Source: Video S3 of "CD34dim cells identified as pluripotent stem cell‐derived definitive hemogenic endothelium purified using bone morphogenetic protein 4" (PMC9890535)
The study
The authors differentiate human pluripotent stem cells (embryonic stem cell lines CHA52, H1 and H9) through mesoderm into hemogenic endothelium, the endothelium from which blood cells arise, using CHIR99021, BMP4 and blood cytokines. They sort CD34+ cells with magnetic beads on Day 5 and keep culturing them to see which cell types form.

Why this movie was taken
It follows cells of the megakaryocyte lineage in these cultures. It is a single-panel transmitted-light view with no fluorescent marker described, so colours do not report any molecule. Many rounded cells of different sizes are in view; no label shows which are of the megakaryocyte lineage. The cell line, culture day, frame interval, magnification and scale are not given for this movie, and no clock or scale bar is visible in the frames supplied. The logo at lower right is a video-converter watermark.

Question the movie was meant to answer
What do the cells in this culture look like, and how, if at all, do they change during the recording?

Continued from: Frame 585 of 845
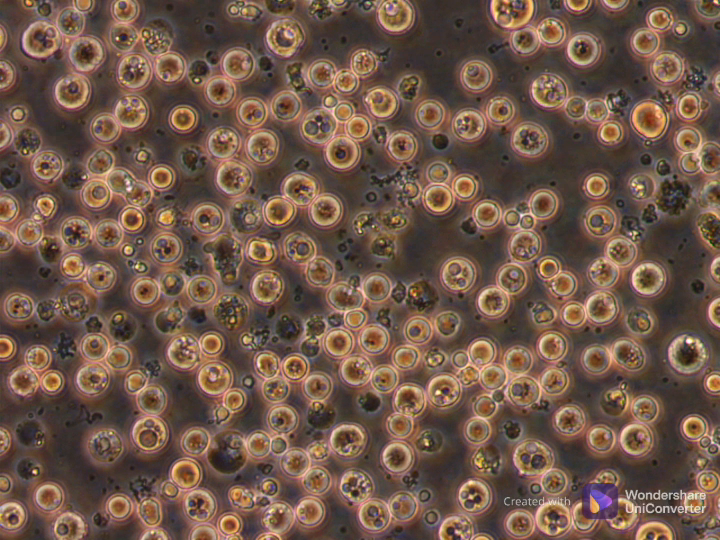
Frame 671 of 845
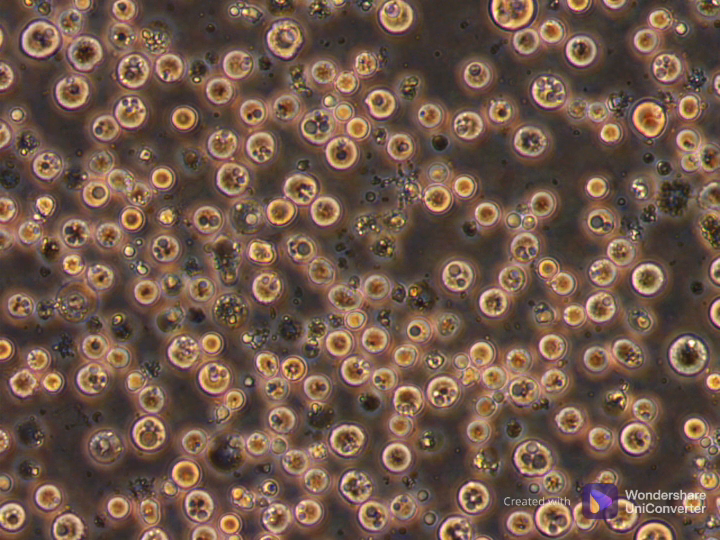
The culture still shows no division, rupture, enlargement or proplatelet extension, and cell contacts hold apart from slight jostling. Late in the interval halos narrow, vacuoles sharpen and the raspberry-like body blurs. The focal plane has therefore probably risen from the dish debris into the round cells, and their slightly tighter rims are not shrinkage.

This plane reveals cytoplasm packed with discrete round compartments in many larger cells, some in a rosette around the centre. The rosettes were already present, so this is not new vacuolation. A few cells have lumpy rims, probably where vacuoles press on the membrane, but no lump grows or detaches. The wide pale cell shows a broad, weak outline about as wide as in the other planes, so it neither swells nor collapses; a leaky, dying cell remains plausible.

During much of this stretch a very faint, blurred shadow slides steadily over the settled cells, more than a compact cell's width in 25 frames. It is probably a cell or clump carried by the medium well above them. The cells below do not follow it, which supports the view that they rest on the dish.

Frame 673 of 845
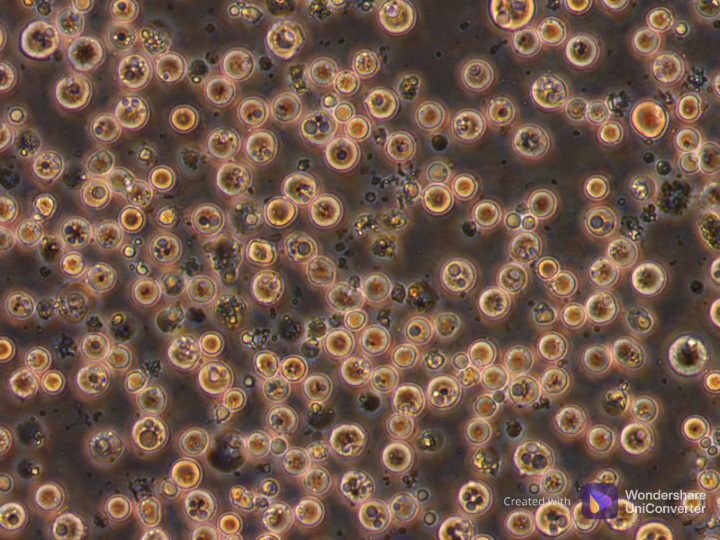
The culture shows no biological change over these two frames: no cell divides, ruptures, enlarges or extends a proplatelet, and contacts hold. The remnants between cells sharpen while vacuoles in many separate round cells soften or look different, so the focal plane has probably dropped back toward the dish. This quick reversal supports the earlier reading that the crisp rosettes were lasting compartments seen at another depth.

The elongated granular cell shows its blunt side projection again, in step with the debris. The projection was therefore probably out of focus rather than withdrawn and regrown, which fits a structure lying low on the dish but still does not separate a macrophage-like cell from a dying one.

The wide outline around the pale granular cell changes in contrast within the same two frames but not noticeably in width. A membrane collapsing or ballooning would move the edge, so this is the same large, thin cell seen at another depth.

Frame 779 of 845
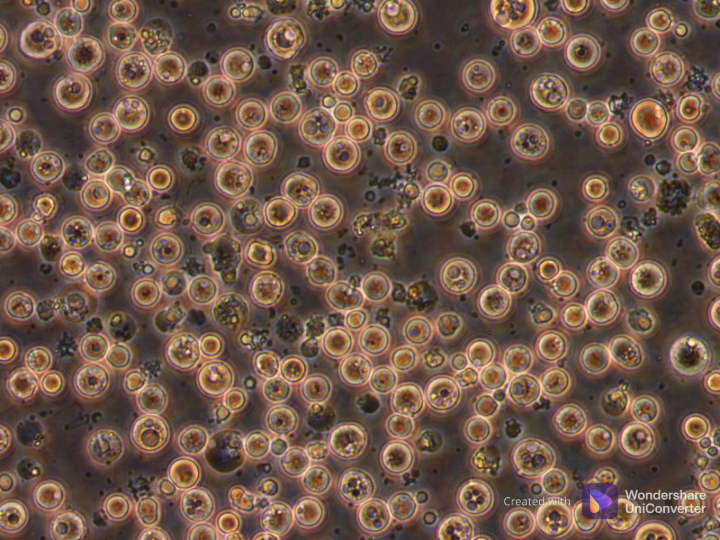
One loose cluster comes apart while the cells around it stay put. A small round body, about a third as wide as the vacuolated cell beside it, first lies under a short stalk-like piece. It slides sideways and by the end rests clear of the stalk, which now sits against a tiny dark particle. This could be a stalk pinching off or two touching fragments rolling apart, and the views do not separate these. The body is probably a shed bleb or cell remnant. A platelet-like fragment is possible, but no parent megakaryocyte is attached to it, so this is not evidence of platelet release.

The cells themselves do not divide, rupture, enlarge or extend a proplatelet, and their contacts hold. The remnants and rims sharpen together early on, then stay fairly even. With focus steady, the vacuolated cells keep their large vacuoles in place, and their small inclusions wander only slowly and slightly, a little more than the interiors of collapsed or smooth cells. That fits confined thermal motion or slight turning of the cell, and shows no transport. Outside the cells, the strings of granules flex far more.

The elongated cell keeps its side projection and engulfs nothing. The bright granules where two pale cells meet grow brighter without crossing between them, so refocusing is likelier than exchange.

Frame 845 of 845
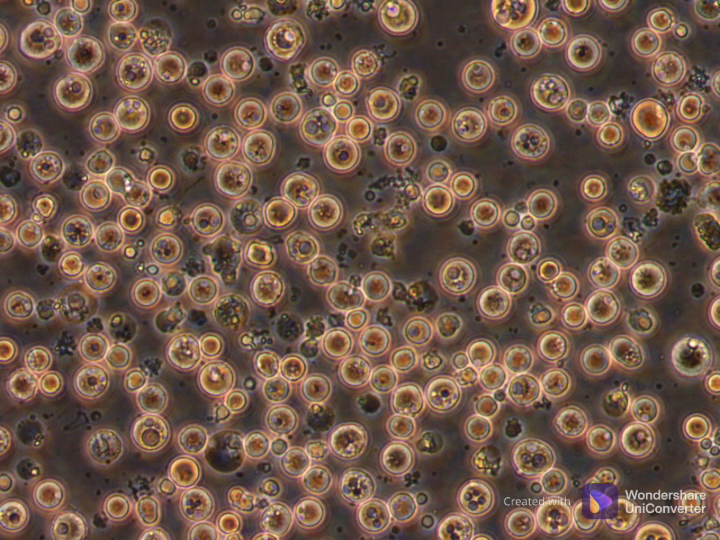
The culture ends much as it began: round, separate cells of mixed size lie among many dead remnants, and no cell divides, ruptures, enlarges or extends a proplatelet. Contacts between cells hold apart from slight jostling.

The small round body that parted from its stalk-like piece moves further away, leaving a clear gap, while the stalk and a tiny particle beside it close up into one bright-tipped remnant. These are loose fragments changing partners, not a cell forming or releasing a process. Inside the vacuolated cells the compartments hold: cells with three large round bodies keep all three, and smaller inclusions shift only slightly, with no fusion or discharge. The rim bead keeps its place and brightness, so it still looks like a lasting inclusion.

Over the whole recording, the movie shows a mixed blood-cell population with much apparent cell death and no visible maturation step. Some large cells could be megakaryocytes, but neither their form nor their behaviour here establishes that. Slow maturation remains untested because the frame interval is unknown, and lineage or ploidy would need markers such as CD41 and DNA staining.

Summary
Hemogenic endothelium normally gives rise to round, loosely attached blood progenitors. In the megakaryocyte branch these become large and polyploid, then extend proplatelets that fragment into platelets. This culture shows a crowded, mixed population: small compact cells, larger vacuolated cells, pale cells that are probably damaged, and collapsed granular bodies that suggest substantial death. No clock is shown, so only frame numbers can be given.

From frame 1 to 845, no cell visibly divides, ruptures, enlarges, extends a proplatelet or engulfs a remnant. Neighbours keep their contacts, and cells shift by only a small fraction of their diameter, a few turning slightly in place (one by roughly 20 degrees between frames 285 and 409). Large vacuoles persist, and small inclusions wander slowly without net transport. The liveliest material lies outside the intact cells: strings of granules attached to a small pale body flex throughout, and a small round body slides away from a stalk-like fragment between frames 673 and 845. Thermal motion and weak flow probably explain both. A very faint, out-of-focus shadow, probably material suspended in the medium, also drifts over the settled cells late in the movie. Refocusing around frames 19–49, 207–251, 283–287, 417–421, 475–481, 529–555 and 655–695 altered apparent internal structure in living and collapsed bodies alike, so those changes are not evidence of vacuole fusion or discharge.

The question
The movie answers this partly. It shows clearly what the cells look like: mostly round, separate and varied in size, many with several vacuoles or inclusions, among dead remnants (frames 1, 285 and 479). At the level of whole cells they do not change; matching cells in frames 1 and 845 keep similar sizes, shapes and neighbours. What does change is passive: slight jostling and turning of cells, slow wandering of inclusions, and rearrangement of loose fragments. The movie does not show which cells are megakaryocytes, nor any maturation or platelet release. In the paper's companion time-lapse movies of the endothelial-to-blood transition, neighbouring frames already show cells shifted and reshaped; all 845 frames here show less cell rearrangement than that. This recording was therefore probably much shorter, perhaps filmed live while the focus was adjusted, and its stillness cannot exclude slow maturation.

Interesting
First, inclusions in vacuolated cells keep their order for hundreds of frames and drift only a little more than the contents of collapsed or smooth cells. This could mean slow thermal wandering in a crowded cytoplasm, or slight turning of the whole cell. I am confident that rapid shuffling does not occur, but unsure which slow motion dominates. Particle tracking at fixed focus, with and without ATP depletion, would help separate thermal from energy-driven motion.

Second, many larger cells hold several round compartments, some in rosettes. I am confident the compartments exist but unsure of their nature: phagocytic vacuoles, lipid droplets, stress vacuoles or, in some cells, nuclear lobes. DNA, lipid and lysosome dyes combined with CD41 and CD14 staining would distinguish these and show whether vacuolation follows lineage.

Third, the flexing granule strings and the small body that leaves its stalk look superficially like beaded proplatelets or platelet-sized fragments, but no megakaryocyte extends them and dead remnants lie all around. I am moderately confident that they are remnants. Staining for tubulin, CD41 and CD42b, with annexin V and a viability dye, would test this. Remnants also persist beside intact cells without visible engulfment, so active phagocytes may be scarce, or clearance may be too slow to register.

